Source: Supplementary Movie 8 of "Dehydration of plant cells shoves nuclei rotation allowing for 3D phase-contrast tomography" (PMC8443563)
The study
The authors use digital holographic microscopy, which needs no dye, to follow living onion epidermal cells as they lose water, as part of developing a way to image plant nuclei in 3D. A single cell layer, peeled from the fourth fleshy scale from the centre, lies between two glass slides in the dark at 20 °C and 35% humidity.

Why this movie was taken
The main set-up (25× objective, green laser) covers few cells, so two others were used to test reproducibility and, at 10×, to see many more cells. Two quantitative phase map time-lapses are shown side by side, both at 632.8 nm (red laser): left, 20× objective, field 352 × 264 µm; right, 10× objective, field 646 × 485 µm. Grey level reports optical phase, which depends on both refractive index and thickness; there is no grey scale bar. No stain or marker is used. No clock is printed; the frame interval for these two recordings is not stated (it was 6 min in the main set-up).

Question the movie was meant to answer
Across many cells, what happens to the nuclei, if anything, while the layer loses water, and how much does this vary from cell to cell?

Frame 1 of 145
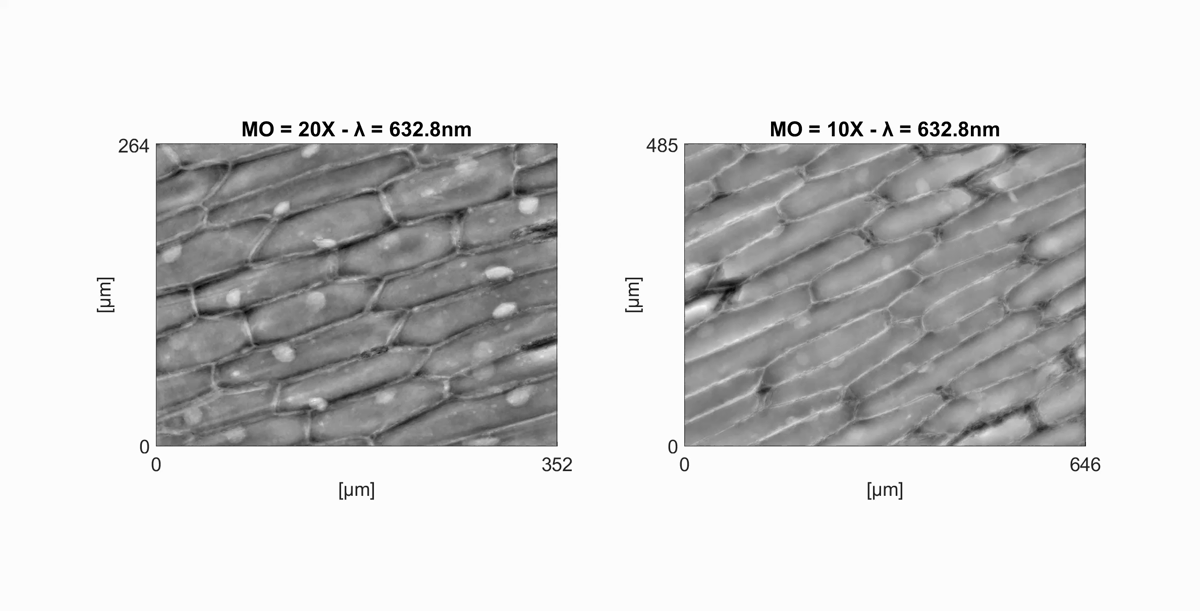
Each onion epidermal cell is a stiff-walled chamber filled mostly by one large vacuole, with the cytoplasm squeezed into a thin layer against the wall and the nucleus held within it. Water drawn in by the vacuole's solutes normally presses the protoplast against the wall and keeps the cell turgid. In this peeled layer water can only be lost, so the experiment asks whether the nuclei respond as the vacuoles drain, and whether neighbouring cells do so together.

At the start the 20× cells look well filled: they are long, closely packed and bounded by continuous walls, and no protoplast has clearly pulled away. Vacuolar sap gives a fairly even phase, except in a mid-layer cell with a low-phase patch beside a faint, round nucleus. Most nuclei delay light more than their surroundings, as expected of protein- and nucleic acid-rich bodies, and are roughly 15–25 µm long. Those beside side walls tend to be narrow and strong in phase, whereas some within the cell outline are rounder and fainter, probably flattened discs seen edge-on and face-on. Small dense specks could be organelles or fixed deposits on the wall. At 10×, nuclei are only faintly distinct, partly from lower resolution, and dark gaps already lie at some cell corners, so the edges of those cells are harder to judge. This is the baseline.

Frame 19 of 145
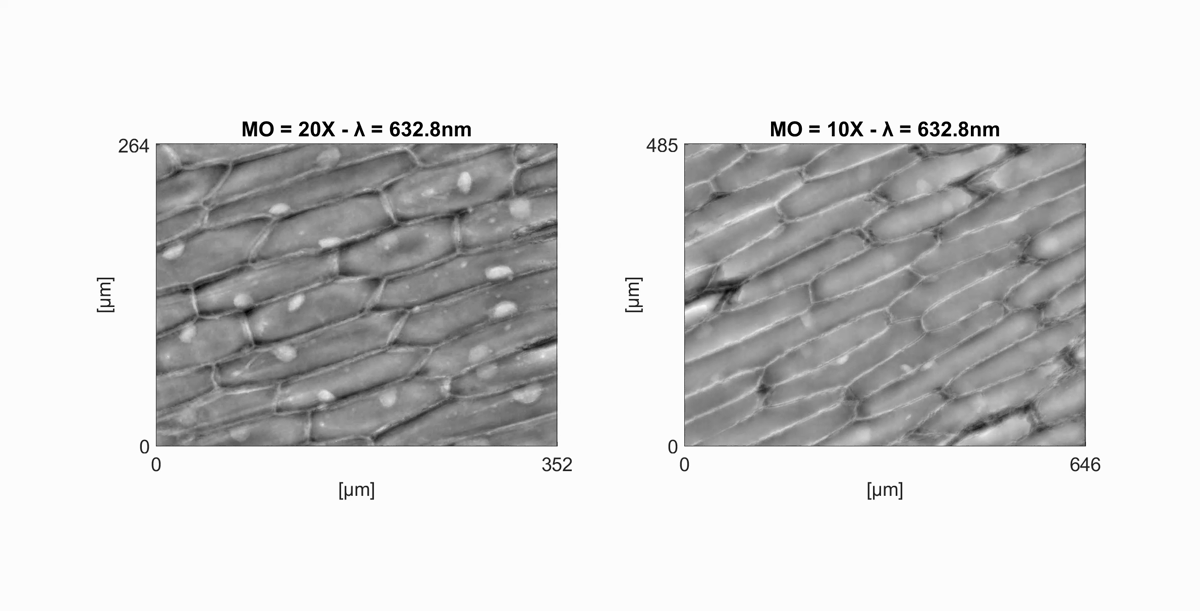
The nuclei are moving and turning independently inside cells that still hold their shape, so the protoplasts are probably alive and not yet plasmolysed. At 20×, the walls stay in place and no protoplast peels away from them. In a wide cell near the upper right, a faint, broad nucleus becomes compact and strong in phase by about frame 13. A round nucleus in a cell left of centre narrows and strengthens more gradually while shifting along its cell. Two others, at the top and far upper right, do the reverse, growing fainter as they shift.

Opposite changes in different cells argue against a shared loss of nuclear water and favour flattened nuclei turning between face-on and edge-on, as guessed earlier, though local density changes are not excluded. What moves them cannot be seen. In plant cells organelle movement generally depends on actin and myosin (PMC8514473), but falling turgor has also been linked to nuclear rotation in drying plant cells (PMC10239806), and an intact protoplast may already be losing water. At 10×, a few nuclei become more distinct while most remain faint.

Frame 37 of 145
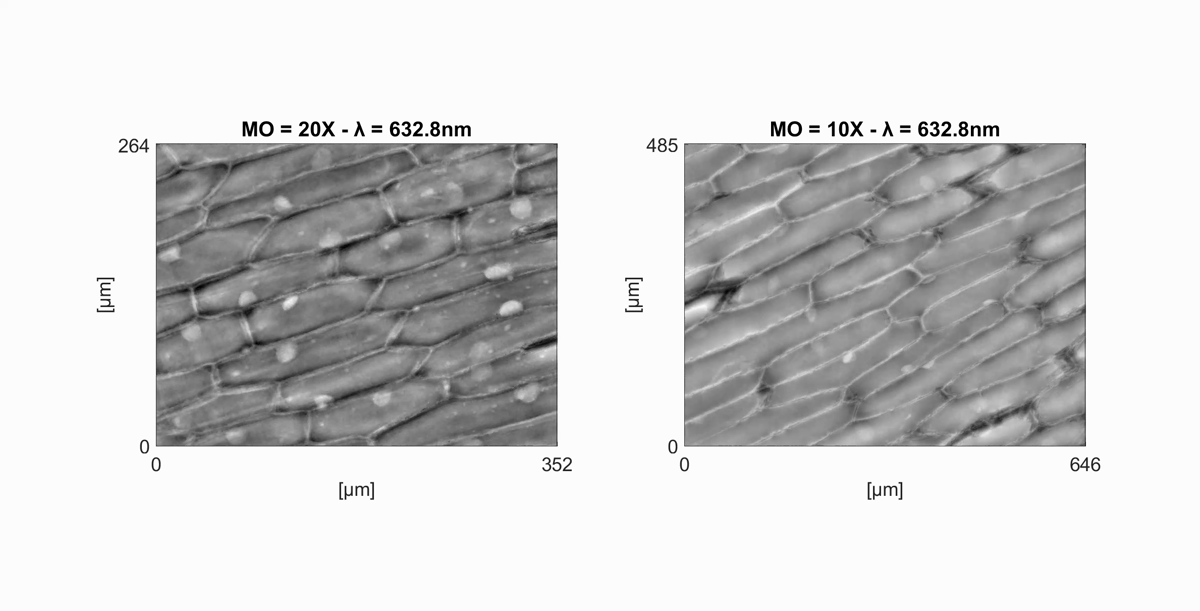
Nuclei are still being moved and turned cell by cell, and two of them now show that their phase changes are reversible. In the wide upper-right cell, the compact nucleus crosses its cell by about 15 µm while staying strong to frame 22, then spreads into a faint, broad body by frame 28, beside bright cytoplasmic streaks. The nucleus left of centre fades, trails a fine strand around frames 22–25, then is compact and strong again from about frame 31, displaced along its cell.

In this second nucleus, projected area and phase contrast change in opposite directions while their product stays roughly constant. A disc of fixed content tipping between edge-on and face-on would do that, and going both ways is hard to explain by steady shrinkage. The strand is probably streaming cytoplasm crossing or lining the vacuole, and a pull along it could tilt the nucleus. Two wall-side nuclei also broaden and fade, while the two strong ones at right barely change. Walls hold their positions, and at 10× there is no collective nuclear response, so any water loss has not yet visibly disrupted the cells.

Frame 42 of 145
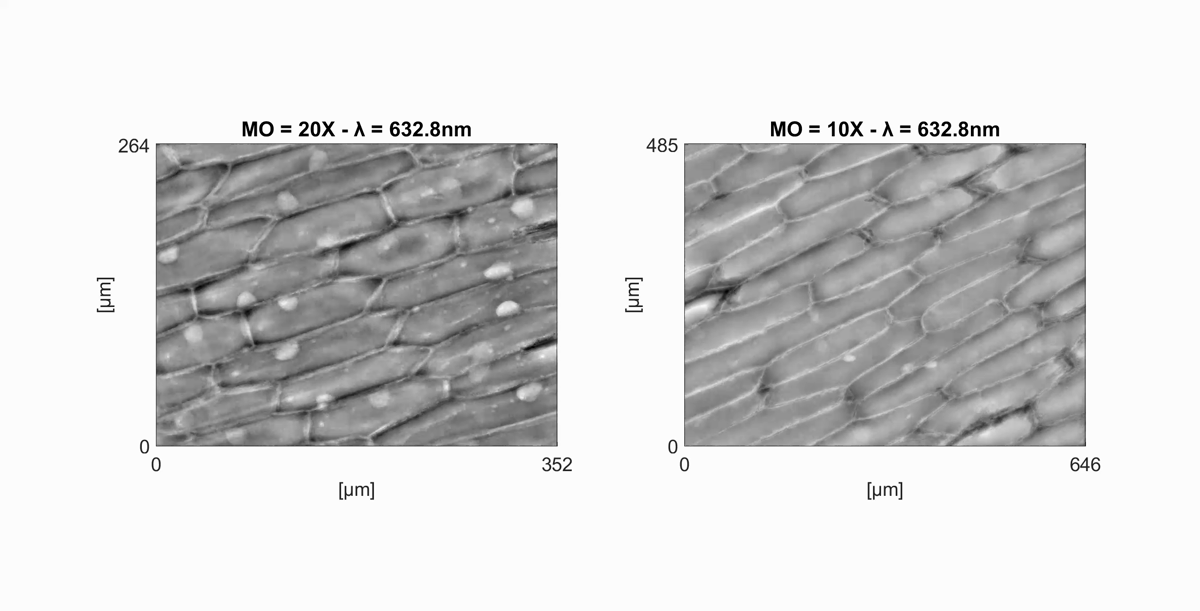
The nuclei keep reorienting separately, and the one left of centre turns back again. It is narrow and strong in phase until about frame 39, then rounder and weaker from frames 40–41 while staying close to the same place. Having now strengthened and faded more than once, it is hard to explain by steady water loss from the nucleus; a flattened nucleus tipping toward face-on fits better. The nucleus in the cell just below does the opposite, going from round to more oval by about frame 40.

Other cells differ too: a nucleus at upper left broadens and one at lower right becomes more compact. The upper of two faint, face-on nuclei at lower right stays where it is, but bright streaks pass over it from about frame 40, so streaming cytoplasm blurs its outline. Streaming could also be what turns the nuclei, though the frames show no filaments and vacuole draining might do the same. At 10×, one nucleus weakens while small dense bodies become clearer in the middle of the layer. Walls stay in place with no clear plasmolysis, and the nuclei show no common response.

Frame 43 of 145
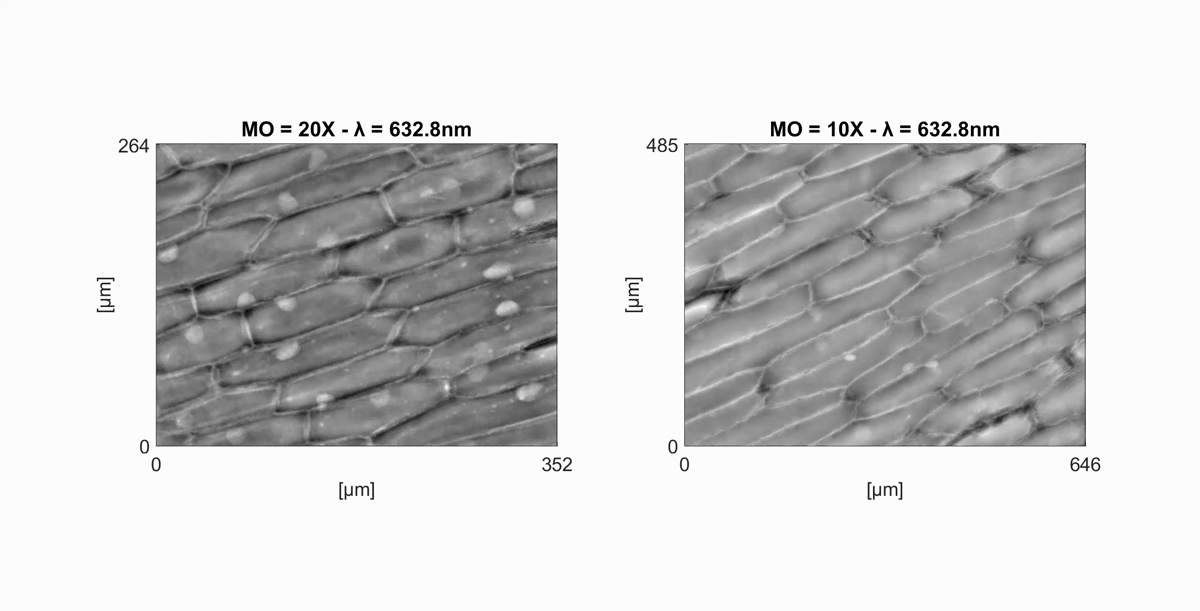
The cells hold their state over this single interval: nuclei stay where they were, and none clearly turns or shrinks. The nucleus left of centre remains in its rounder, weaker form, consistent with the flattened body resting closer to face-on after its last turn, while the two strong nuclei at right keep their oval outlines. Reorientation therefore seems to come in episodes separated by pauses rather than as continuous rotation.

The cytoplasm is more changeable. The bright streak lying over the upper faint nucleus at lower right has gone within this one interval, probably because streaming carried it on. Beside the far upper-right nucleus, tiny bodies next to a dense speck also fade, whereas the speck itself and others like it have kept their places since the start, so they are probably fixed to the wall or cortex rather than drifting. The 20× layer darkens slightly as a whole, but a uniform phase offset is enough to explain that, so it is not evidence of water loss. Walls keep their shape and no protoplast detaches; at 10× there is still no shared nuclear response.

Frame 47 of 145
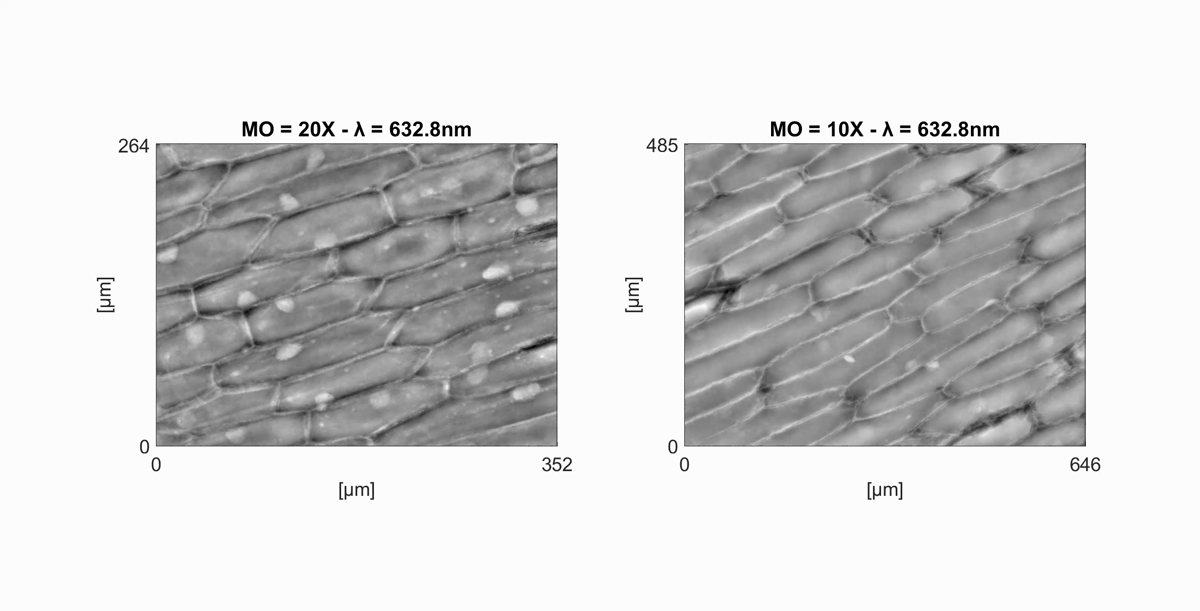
Nuclear movement continues cell by cell. At lower right, the two faint, round nuclei in adjacent cells become clearer from about frame 44 to 47. Both keep their place and size, and the upper one sharpens as the last of the bright streaks leaves it, so less overlying cytoplasm is the simplest reason, though a slight thickening along the light path is possible. The nucleus left of centre stays in place but regains some phase strength and becomes more compact by frame 47, so its rounder state was another temporary pose.

In the wide upper-right cell, the broad nucleus stays faint while the bright streak beside it breaks into smaller spots, consistent with organelles and cytoplasm being redistributed by streaming. At 10×, one compact, nucleus-like body narrows while its neighbours hardly change. The 20× layer lightens again as a whole, which supports reading the earlier darkening as a phase offset. Walls stay put without clear plasmolysis, and the nuclei still do not change together.

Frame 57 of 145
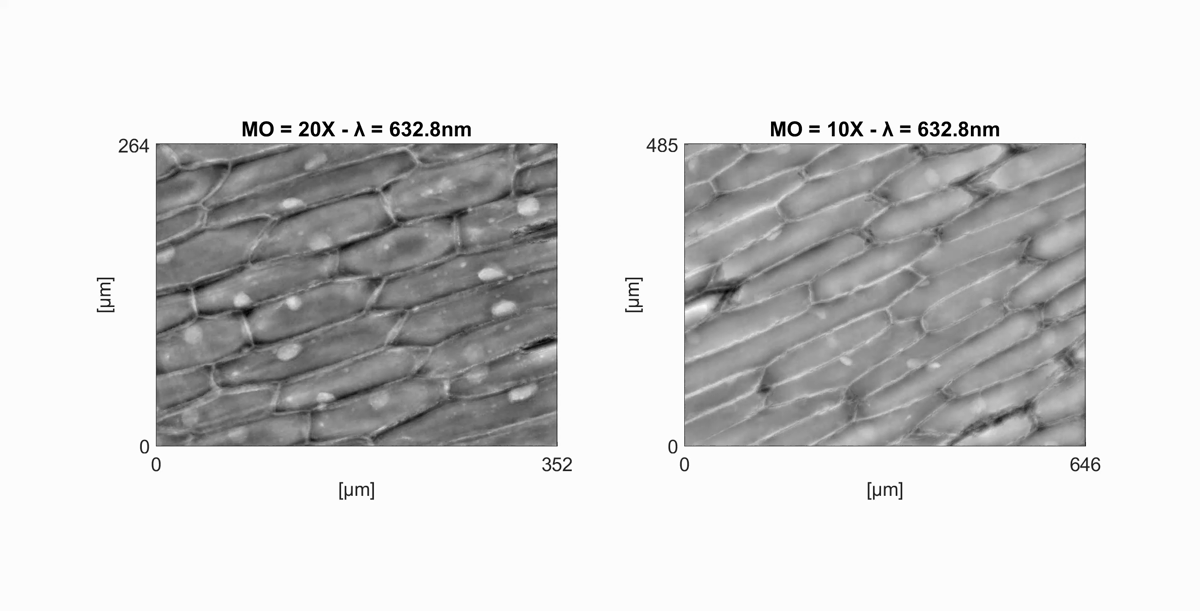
The nuclei keep repositioning one cell at a time. The one left of centre goes through another full pose change: by frames 50 to 54 it is narrow, strong in phase and drawn to a point across its cell, then by frame 57 it is a small oval again, shifted slightly along the cell. The pointed shape suggests a local pull, probably from actin-linked cytoplasmic strands, as the flattened nucleus tips edge-on. Its recovery argues against lasting shrinkage.

The upper-left nucleus changes more steadily, from irregular and rounded to a slim oval lying along the side wall by frames 54 to 57, as if turning edge-on against it. At lower right, the upper of the two face-on bodies that had become clearer fades again while the other persists, so that clarity was temporary too. At 10×, one compact nucleus weakens while a few others become faintly visible. Cell outlines hold without clear plasmolysis, so there is still no shared drying response.

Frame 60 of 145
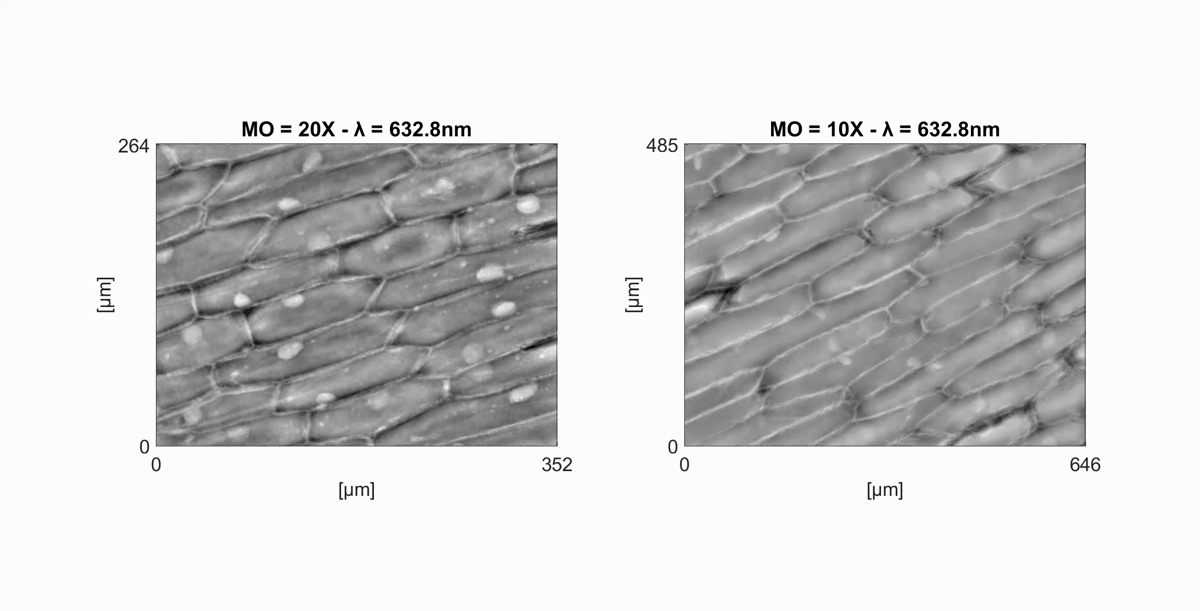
The nuclei continue to change pose independently, and the one left of centre turns again. From frame 58 it stretches from a small, strong oval into a longer, weaker one lying along the upper side wall, and it keeps that form to frame 60. Spreading as it weakens fits a flattened body tipping partly back toward face-on, rather than steady loss of nuclear water. Its neighbour across the side wall goes the other way, from a dull round body at frame 56 to a compact, strong one by about frame 59. The nucleus at the top swings to a steeper angle across its cell.

At lower right, the upper face-on nucleus becomes clear again, while a bright streak of probable cytoplasm crosses the one below. In the wide upper-right cell, scattered bright streaks gather into a compact patch over the broad nucleus by frame 59. This is probably cytoplasm and organelles collecting around it, although partial tilting of the nucleus could add to the phase.

The strong nuclei at right barely change, walls hold without clear plasmolysis, and at 10× no shared nuclear response appears.

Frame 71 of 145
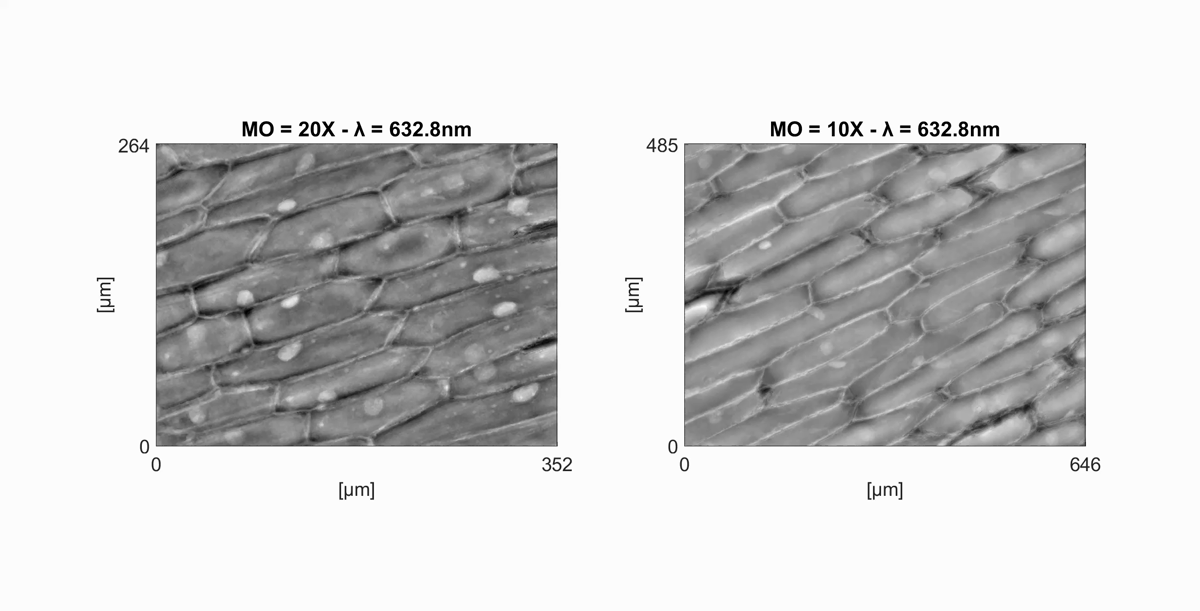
Nuclear repositioning now reaches cells that had been quiet, still without a common direction. The nucleus left of centre stays long and weaker along the wall to about frame 67, then draws into a compact, strong oval by frames 69–71. Its neighbour across the side wall does the opposite: strong and small until about frame 70, it is rounder and weaker by frame 71. The nucleus at the far upper right rounds up around frames 64–65, then shifts along its cell and weakens. Shared shrinkage would not readily produce these opposite changes; tilting of flattened nuclei still fits better, whether streaming cytoplasm or a draining vacuole turns them. In the wide upper-right cell, the compact patch disperses into faint bodies, so that gathering of cytoplasm was temporary.

At 10×, a wall-side nucleus toward the left leaves its wall from about frame 65, moves into its cell and becomes a compact, strong oval by frames 69–71, while others elongate or fade. Similar independent behaviour therefore occurs in the second recording. Cell outlines hold without clear plasmolysis.

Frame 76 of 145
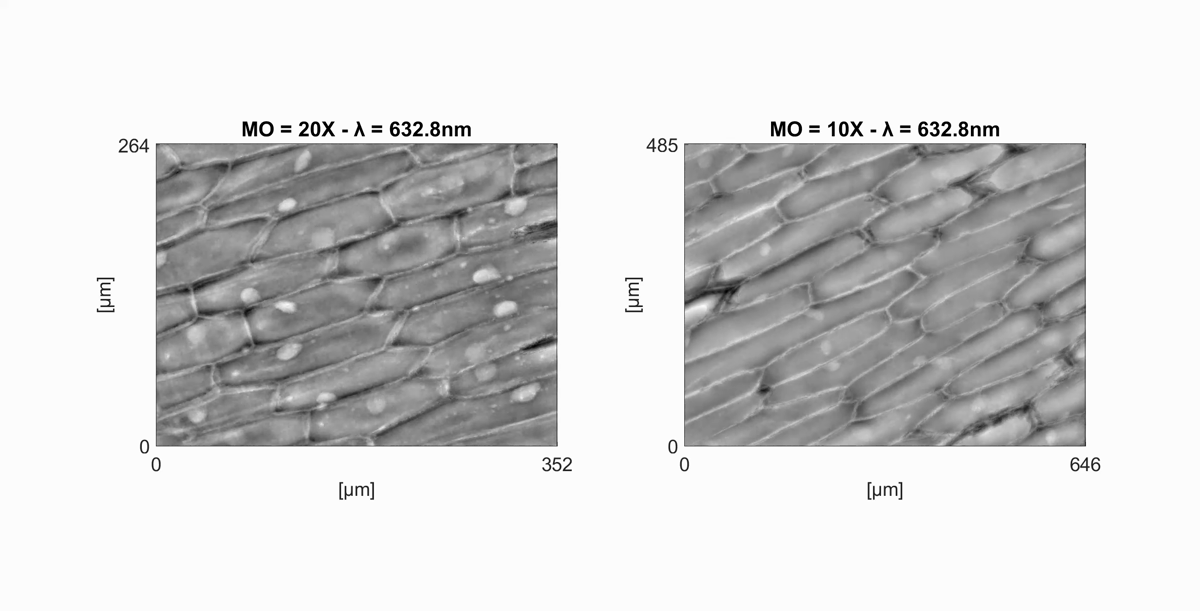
Individual nuclei keep being tilted and pulled within cells that hold their shape. The nucleus left of centre leaves its compact oval pose again: from about frame 73 it narrows and shifts slightly along its cell, and by frames 75–76 it tapers toward one end while staying strong in phase. This resembles its earlier pointed form and again suggests a local pull, possibly through cytoplasmic strands, on a flattened body seen nearly edge-on. Its neighbour across the side wall stays round and moves only slightly.

The nucleus at the top becomes slimmer and stronger in phase, whereas the broad one in mid-layer remains a faint disc. At 10×, the left-hand nucleus that had become compact in mid-cell spreads and weakens by frame 76, so its strengthening was also reversible. The changes remain opposite from cell to cell and there is no clear plasmolysis, so neither recording shows the nuclei responding together; slow drying of still-intact cells would not be visible in this way.

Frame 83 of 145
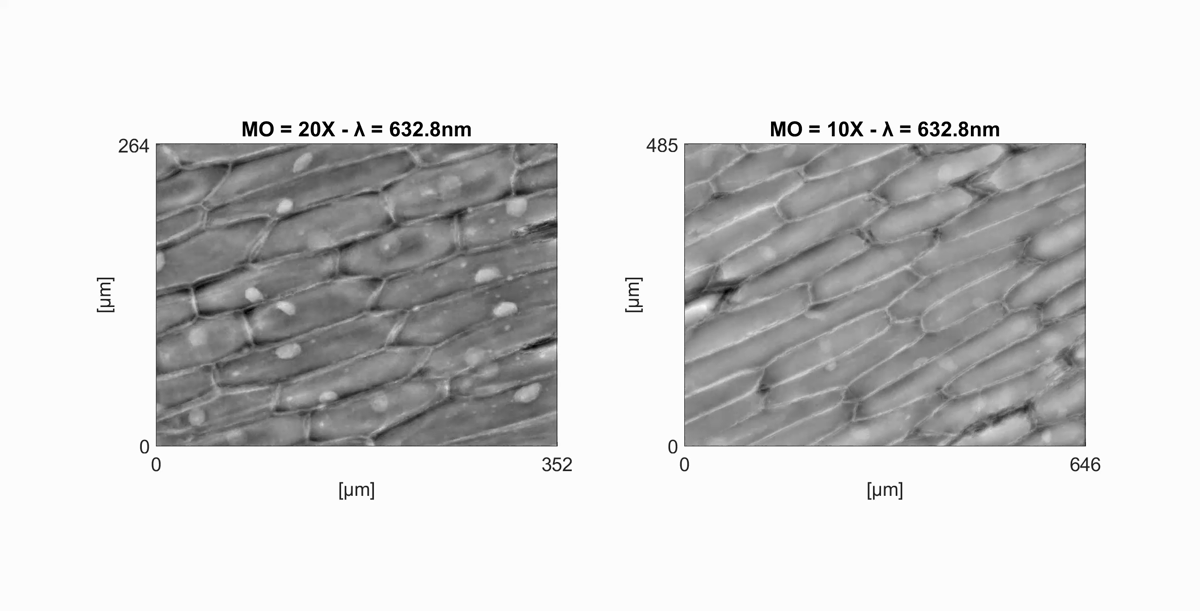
The nuclei are still being turned one at a time, and the tapered pose of the nucleus left of centre proves longer-lasting than its earlier ones. It stays narrow and strong in phase throughout, lying obliquely across its cell, as if a steady pull holds it nearly edge-on. Its neighbour across the side wall, round at frame 76, becomes a tilted oval and edges along its cell by frames 82–83, probably beginning a similar tip, while the strong nuclei at right barely change.

In the mid-layer cell with the low-phase patch, the nucleus remains the faint, round body it has been since the start, and becomes slightly clearer by frame 83. A dense speck beside it has not moved. The patch is a little larger and darker than at the start, so the cell is probably becoming locally thinner or more dilute there. In the wide upper-right cell, streaks around the broad nucleus again rearrange. At 10×, changes remain weak and scattered. Walls hold without clear plasmolysis and no shared nuclear shrinkage appears, which points to separate movement in each cell but does not say what drives it.

